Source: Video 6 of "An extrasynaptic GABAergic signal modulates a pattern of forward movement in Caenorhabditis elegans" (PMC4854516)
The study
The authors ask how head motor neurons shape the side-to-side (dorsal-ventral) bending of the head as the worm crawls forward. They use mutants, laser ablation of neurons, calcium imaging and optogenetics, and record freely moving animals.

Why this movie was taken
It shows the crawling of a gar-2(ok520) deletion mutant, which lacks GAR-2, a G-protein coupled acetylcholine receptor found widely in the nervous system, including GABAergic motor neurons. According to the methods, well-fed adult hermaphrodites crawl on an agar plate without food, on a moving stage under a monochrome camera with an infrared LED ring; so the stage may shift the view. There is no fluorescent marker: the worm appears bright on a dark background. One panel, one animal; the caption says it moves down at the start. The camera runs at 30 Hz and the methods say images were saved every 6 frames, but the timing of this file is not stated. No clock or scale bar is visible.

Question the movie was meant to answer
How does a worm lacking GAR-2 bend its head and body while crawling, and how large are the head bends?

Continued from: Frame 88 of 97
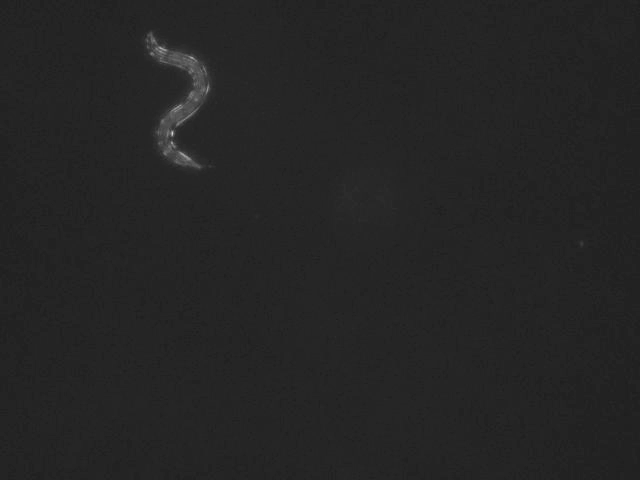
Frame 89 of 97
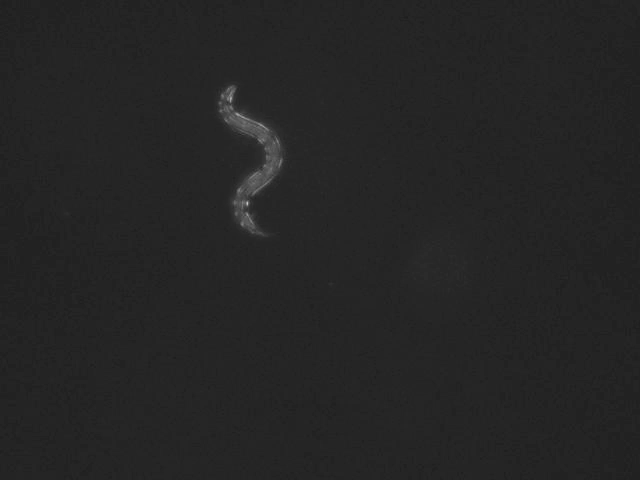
The worm deepens its new head swing while still crawling forward, so the nose deflection at frame 88 began a true reversal and was not just foraging. The front of the head, about 60 degrees off the neck line before, now turns by roughly 90 degrees toward the same side, and the curve has begun to spread back from the nose. SMD-like drive has probably switched sides and persists, since the nose shows no opposite deflection yet.

The neck-to-midbody bend and the rear bend both ease by about 15 degrees, to roughly 105, yet stay almost fixed beside the faint speck as the nose advances and the tail is drawn in. The animal's large displacement is mostly stage motion. The slight slip noted at frame 88 has nearly paused, and body-wall muscle is handing both curves backward with most of their depth.

This swing builds quickly and may not be finished, so its final depth, and any bearing on weaker RME braking without GAR-2, is still open.

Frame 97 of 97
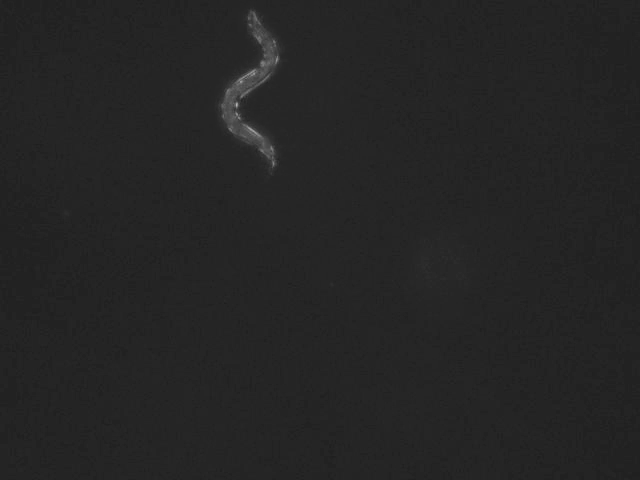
The worm completes the swing under way at frame 89 and makes another to the opposite side, crawling forward as the movie ends. The first swing deepens from about 90 to 145 degrees. The nose tip then flips across, and the new turn peaks near 115-120 degrees before opening to about 85 degrees at the neck. The tip now tilts slightly outward, perhaps starting another reversal. SMD-like outputs have probably switched sides once more, with drive at the tip fading first.

The view holds still, so this advance is real crawling. The first head bend becomes the midbody bend at about 110 degrees, barely moving on the agar, while the older bends reach and run off the tail. Body muscle keeps most of the curvature with little slip.

Across the movie, deep, variable head swings recur on both sides without breaking the forward wave. This fits loss of GAR-2 weakening RME's limit on amplitude while sparing the rhythm. The site of GAR-2 action and any excess over wild type remain untested here.

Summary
The worm crawls forward by bending its head alternately to each side and passing each bend back to the tail. Cholinergic SMD neurons probably drive the swings; in other work they excite neck muscle and also act on the GABAergic RME neurons to set head-bend amplitude [PMC6010301]. GAR-2 could help recruit that brake. Body-wall muscle then hands the curvature backward, probably through stretch-sensitive B-type motor neurons [PMC8560089].

File timing is not stated, so times are frame numbers. The animal starts in an S-shape (frame 1) and makes hooks of about 140 and 175 degrees by frame 13, the second in two pulses as crawling slows. Nineteen alternating swings peak in the whole movie, averaging about 134 degrees. Most reach 115-160; the shallowest, near 95-105, come around frames 37-41. Forward crawling never stops, every hook seen to finish resolves into an opposite bend, and no reversal or omega turn occurs. Neuronal activity is not visible.

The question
Without GAR-2, this worm's head bends are deep, alternating and variable, from about 94 to 174 degrees (mean 134, SD 18). Measured the same way, the paper's wild-type movie gives 15 swings of 65-114 degrees (mean 87, SD 12), so nearly all of this mutant's swings exceed the largest wild-type one. The movie of a worm with RMED and RMEV ablated averages about 106 degrees and the GABA-deficient unc-25 movie about 119, also above wild type; SMD ablation gives about 60. Each is one animal.

The body still carries a forward wave, and its midbody bends are also deeper than wild type (about 89 against 62 degrees). GAR-2 is therefore not required for rhythm or propagation here. The large bends fit weakened RME braking, but other work finds that GAR-2 inhibits cholinergic activity in the motor circuit [PMC7351583], so extra acetylcholine drive could also deepen bends. More animals, cell-specific rescue and RME imaging are needed. Off-food turning drive could contribute.

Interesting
1. The worm curves through nearly half a turn: its head leads down at frame 1, sideways at frames 33 and 50, and up at frame 97. Head swings are about equal on the two sides (137 and 132 degrees), yet midbody bends average about 105 degrees on the inner side of the curve and 73 on the outer. The bias may therefore lie in how the body keeps each bend, not in head drive. The asymmetry is clear in this animal; its cause is not. Test: track many mutants and wild types, scoring dorsal and ventral bends separately in head and midbody.

2. Body muscle keeps 70-90% of some head bends (frames 33-39, 60-66) and only 30-40% of others (frames 27-33, 41-46). The losses fall mostly, not only, on the outer side, often with tailward slip. Body circuits may cap or locally adjust curvature; variable agar grip is an alternative. Confidence is moderate. Test: measure curvature along the body with muscle calcium imaging, on agar of different stiffness.

3. The nose often reverses while the neck holds the old bend (frames 25, 63). Head muscle may switch in sequence, although foraging flexions look similar. The sequence is fairly certain, its circuit basis is not. Test: image SMD, RMD and RME during swings, then ablate each class.

